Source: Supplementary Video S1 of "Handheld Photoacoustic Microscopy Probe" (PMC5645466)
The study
The authors build a small handheld optical-resolution photoacoustic microscope, steered by a two-axis waterproof MEMS mirror, and test it on phantoms, living mice and a human mole.

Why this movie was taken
It is a live demonstration on the ear of an anaesthetised, depilated Balb/c mouse (3 weeks old), recorded from the LabView display. No label or dye is used: 532 nm laser pulses are absorbed by natural pigments, chiefly haemoglobin in blood, and the resulting ultrasound is detected. Brightness is photoacoustic signal (grey bar, 1.50 to 1500, uneven steps). The single panel, titled "C-scan", appears to be a top-view maximum amplitude projection built up line by line as the mirror scans; the vertical axis is printed "Depth (pixel)" but is probably the slow scan axis (unsure). One full 700 × 700 pixel image takes 20 s (35 lines per second) and covers about 2 × 2 mm. There is no clock or scale bar; playback speed is not stated. Vessel types are not labelled.

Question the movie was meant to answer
What can the probe show of the blood vessels in a living mouse ear, without averaging frames, during one scan?

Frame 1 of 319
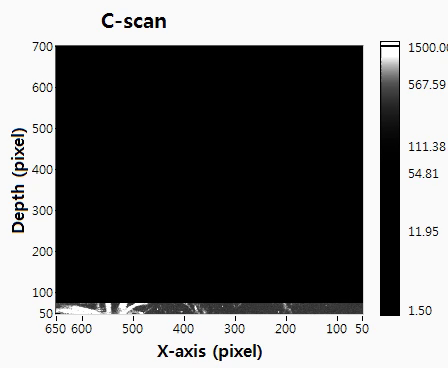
The mouse ear's skin circulation is carrying haemoglobin-filled red cells through a branching vascular tree, and those cells provide the contrast here. The ear is a thin cartilage sheet between two layers of skin. In mouse ears generally, arteries and veins enter at the base, often run in pairs, and divide toward the rim into arterioles, capillaries and venules, which supply the tissue and help shed heat. Haemoglobin absorbs 532 nm light strongly; each pulse warms red cells slightly, and their rapid expansion launches ultrasound. Balb/c mice are albino, so melanin should add little. At this single wavelength, signal mainly reports how much haemoglobin lies in the focus; it cannot by itself separate arteries from veins or measure flow.

The scan will test how much of this tree can be resolved without dye or averaging. Only a narrow strip of ear has been sampled so far. It already crosses a broad, strongly absorbing structure, probably a large vessel cut obliquely, beside several narrower vessels that curve or diverge, suggesting a branch point. Farther across, fainter, thinner strands are probably small vessels in sparsely perfused-looking skin. The rest of the field is unscanned, so its darkness says nothing about blood supply.

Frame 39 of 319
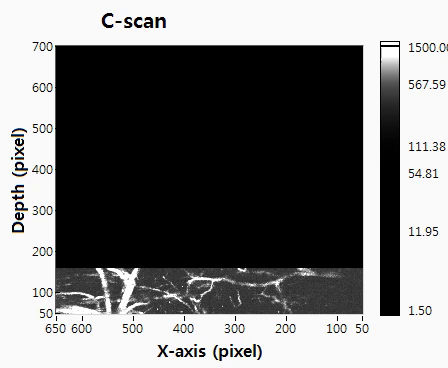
The ear's circulation is showing its hierarchy: two large vessels run side by side, and finer branches spread through the skin around them. Nothing is growing; about 85 more lines (roughly 2.4 s at the stated rate) have sampled vessels that were already there. The wider trunk, roughly 50 µm across if the field is 2 mm, forks at the newest lines, while its neighbour stays unbranched. This is probably a vein with its companion artery, since ear veins are usually the wider of the pair, but haemoglobin signal alone cannot prove it.

The faint strands I called sparsely perfused-looking now join a winding vessel with side branches and a closed loop. The loop could be an anastomosis, which would give blood alternative routes, or vessels from different depths overlapping in projection. Smooth vessel edges from line to line suggest little breathing motion. Capillaries between these branches may be too weakly absorbing or out of focus, so the dim gaps need not be bloodless.

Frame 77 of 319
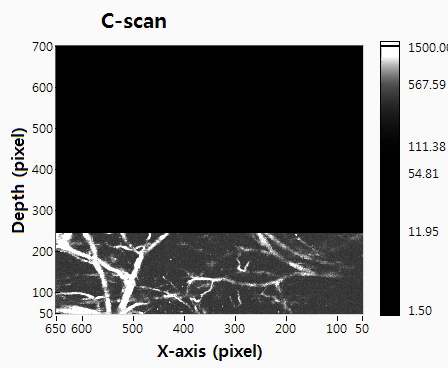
The ear's larger vessels keep dividing into narrower ones, spreading exchange over more skin. The wide trunk's two limbs now separate clearly: one passes across the companion vessel, while the other thins slightly and splits again into several finer branches. If the trunk is a vein, as I guessed, these forks are really tributaries merging, with blood running from twigs into trunk; the image cannot show flow direction.

The companion keeps its course and width through the crossing, which favours two vessels passing at different depths over a junction. That fits an artery–vein pair, although projection cannot exclude a connection.

Across the field, several roughly parallel vessels converge on the end of the winding vessel, so it is probably a side branch of that group. Between the two territories, only faint patches appear, perhaps small or out-of-focus vessels. The scanned vessels look unchanged, but each line is sampled once, so this cannot rule out constriction or dilation.

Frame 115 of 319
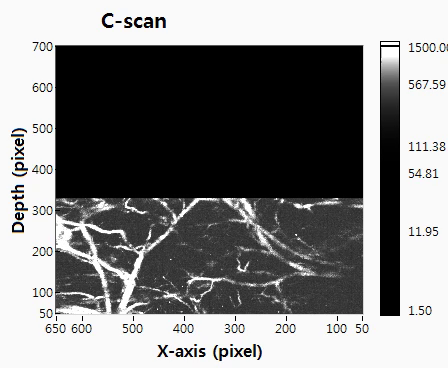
The two vascular territories are drawing together: the trunk's diagonal limb gives off a side branch, then heads toward the bundle of parallel vessels, and at the newest lines only a short gap separates them. They may join in an arcade, which would let blood reach this skin from either side, but the next lines must show whether they meet or cross.

The companion vessel, which I called unbranched, now ends in a T-shaped junction. One arm runs toward the broad, strongly absorbing area beside the trunk's other limb; the second bends back toward the trunk's fork, so a twig I assigned to the trunk may belong to the companion. If these vessels connect, the artery–vein pairing weakens, unless this is an arteriovenous shunt; overlap at different depths would preserve it.

Beyond the T, a hazy patch probably contains small or out-of-focus vessels. Previously scanned vessels keep their appearance because they are not resampled, so this says nothing about vessel tone.

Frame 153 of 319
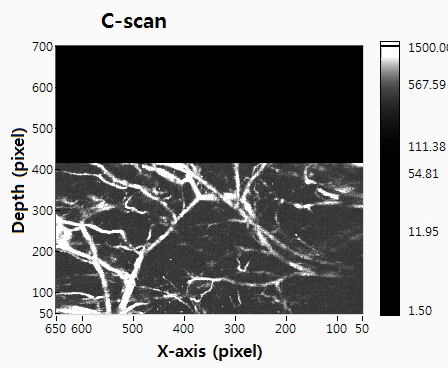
The trunk's diagonal limb and the parallel bundle now appear to be joined, as the arcade idea predicted: a bridge about 0.2 mm long, and broader than the limb itself, closes the gap between them. Such a link would let blood bypass a narrowed or blocked branch. The bridge lies almost along the scan lines, so a small movement could distort its shape, and its signal thins just where it should meet the bundle, so that end is less certain.

One slender vessel from the bundle passes straight over the bridge and continues diagonally without bending. A branch of it, leaving just before the crossing, runs over the bridge's bundle end and onward by itself. This thin forked vessel probably lies at a slightly different depth, and may be an artery crossing connected veins; the wider bundle vessel beside it continues separately, diverging from the branch. The limb's end turns toward a wider vessel beyond. The limb's earlier side branch proves to be a long, winding vessel, feeding or draining the skin between the territories.

Toward the far edge, short, thick vessel segments stop abruptly, probably where they leave the focal depth.

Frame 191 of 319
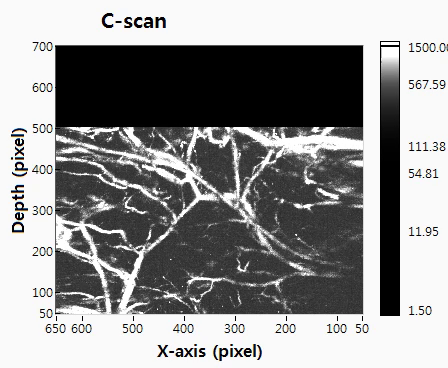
The ear's network now reveals a larger vessel that the bundle probably drains into or is fed by. The thickest vessel so far, very roughly 70-90 µm wide, crosses the skin almost along the scan lines and then bends obliquely. The continuation of the wider bundle vessel reaches its underside; the slender vessel's branch heads toward its oblique part, with the join not yet clear. If the first is a true junction, and the bridge really meets the bundle, the first trunk is linked to this second one, so the skin between could be served from either side. The slender branch need not be part of that link: if it is an artery it would accompany or cross the thick vessel rather than open into it. The thick vessel's width suggests a vein, but strong signal saturates the display and may exaggerate it.

The slender vessel that passed over the bridge continues into several long, nearly parallel vessels, where the "wider vessel" I noted beyond the limb's end also runs. This side-by-side course fits artery–vein pairing, though not proof. Tight, winding twigs near the newest lines may be small local branches.

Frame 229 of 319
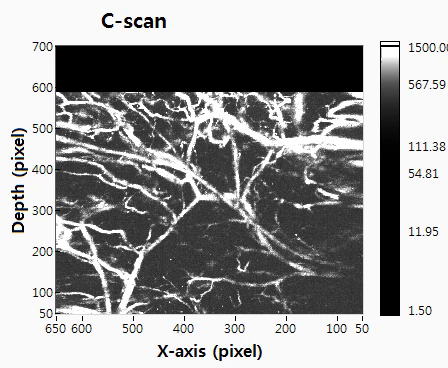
The ear's vessels now seem to close into a mesh, but not every contact is equally secure. The slender vessel's branch reaches the edge of the thick vessel's oblique part and dims as it arrives, so it may join there or pass beneath. Another vessel, rising from the limb's end and the parallel group there, arrives where that oblique part breaks up. If this contact and the bundle vessel's earlier one are true junctions rather than overlaps, blood has at least two routes between the first trunk and the thick vessel.

The thick vessel divides into a cluster of narrow, winding branches, and the twigs I called local branches now form a small loop beside it. If it is a vein, as its width suggests, this is probably where several tributaries merge.

Fine, tortuous vessels are denser throughout the newly sampled skin, with another closed loop toward one edge. This may be a richer superficial network, or simply skin lying closer to focus. Across the thick vessel, a broad, soft-edged segment fades out before reaching it, probably because it lies at another depth.

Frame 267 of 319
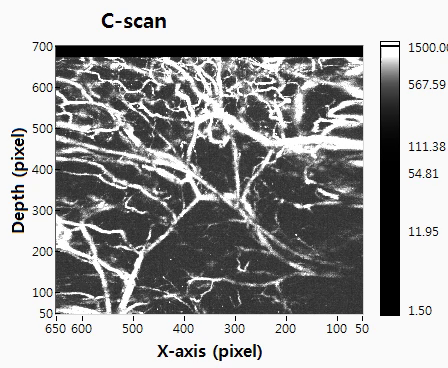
The ear's thick vessel now shows its catchment: several narrower vessels fan out from the cluster where it broke up and keep dividing into the skin beyond. This strengthens the idea of converging tributaries if the vessel is a vein. If it is an artery, the same fan would distribute blood, and flow direction remains unseen.

Between and beside these branches, the finest vessels form a tortuous mesh with many small closed loops, mostly a few tens of micrometres across and some roughly 100 µm. Such a mesh shortens the distance from blood to tissue and offers detours around a block. It probably includes small venules, arterioles and perhaps some capillaries. Some sharply kinked twigs lie along the scan lines, so slight motion could exaggerate their bends.

The soft-edged segment beyond the thick vessel does not simply stop: its far end arches over and meets a broad vessel running to the edge. That looks like one continuous vessel here, but it is probably a crossing, since in the study's 3D rendering of this ear the soft-edged vessel and the edge-bound one lie at different depths. The denser mesh beside it lies at a different depth too, so it may partly reflect better focus rather than richer supply.

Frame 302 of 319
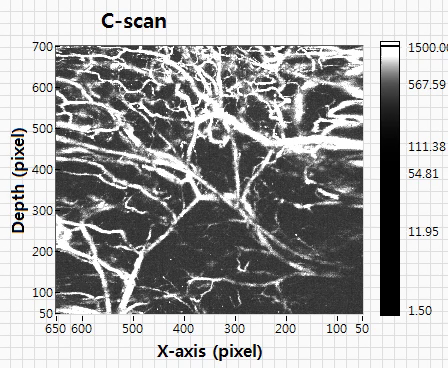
The ear's fine mesh continues to the last scanned line, so its branches and loops extend beyond this field. The final 25 or so lines, under a second of scanning at the stated rate, add more narrow vessels at the end of the fan and several running nearly parallel to the scan lines. The latter may be real cross-links, but slight motion or the mirror's turnaround could stretch them. The fan's branches leave the field still dividing, so their source or drainage remains unseen.

The picture then stays unchanged, probably because acquisition has stopped; this is a held image, not evidence of steady perfusion.

The completed map shows one connected-looking hierarchy, from trunks tens of micrometres wide to twigs a few pixels across, perhaps 10 µm, with hemoglobin as probable contrast and no averaging. Because each line was sampled once over about 20 s, it records anatomy rather than flow or changes in vessel tone, and artery–vein identities remain inferred.

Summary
The mouse ear's skin circulation carries red cells whose haemoglobin absorbs the laser pulses and provides the contrast. Large vessels divide or merge into smaller ones, which spread blood close to the tissue. The vessels did not visibly change; the scan exposed them progressively. Times below are estimates from the printed line number and the stated 35 lines per second.

At about 2 s (frame 1) only a strip with a few vessels was sampled. By about 7 s (frame 77) a wide trunk had forked beside a companion vessel. By about 12 s (frame 153) a short, broad bridge appeared to link the trunk's limb to a separate bundle, with a slender forked vessel crossing over it. By about 17 s (frame 229) further contacts reached a thicker vessel, making apparent loops. By about 20 s (complete by frame 302) that vessel's fan and a tortuous fine mesh filled the last skin sampled. Each line was sampled once, so the map shows anatomy; flow direction, vessel tone and artery–vein identity remain unknown.

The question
The movie answers this partly. In one roughly 20 s scan, the probe shows the living ear's vascular architecture without dye: trunks and forks (frame 77), crossings and a probable bridge (frame 153), a thick vessel with its branches (frame 229), and small loops and twigs perhaps 10 µm wide (frame 302). Vessel edges stay largely continuous between lines, so motion did little harm. The absence of averaging comes from the study's description and cannot be checked in the frames. The movie does not establish depth, oxygenation, flow or true calibre, because it shows one wavelength, one pass and a saturating projection. Depth matters: the study's 3D rendering of this ear separates vessels that seem continuous here, such as the soft-edged segment and the edge-bound vessel it meets. Whether single capillaries are resolved is also unsettled.

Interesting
First, a bridge appears to join two territories (frame 153), and further contacts close loops with the thick vessel (frame 229). These could be collateral routes around a blockage. The slender forked vessel that crosses the bridge is probably not part of them and may be an artery running over linked veins; in other mouse ears, paired arteries are about half as wide as their veins [PMC5854068]. I am moderately confident of the bridge, less of its bundle end and of the slender branch's contact with the thick vessel, and nothing here shows that any link carries flow. Oxygen saturation imaging at two wavelengths, and flow tracking before and after occluding one limb, would test this.

Second, small vessels look much denser beyond the thick vessel (frame 302): strong signal covers about 45% of that skin, against about 15% of the first skin scanned, and vessel length per area is roughly three times greater. This could be richer supply, depilation-induced dilation or better focus. The difference is clear, its cause is not. In another mouse ear study, small vessels lay above the large ones in depth slices [PMC5854068], so focus alone could favour one set. Repeat scans at several focal depths, before and after depilation, followed by CD31 staining, would separate these.

Third, the mesh contains winding vessels and closed loops, some about 100 µm across. They could be plexuses around hair follicles, which in mouse ears rest from about day 17 [PMC5610035], or a young network still remodelling, since the ear lengthens until about day 20 [PMC11883244]. This is a guess, since overlap can mimic loops. Co-imaging follicles and rescanning the same ear over weeks would test both ideas.

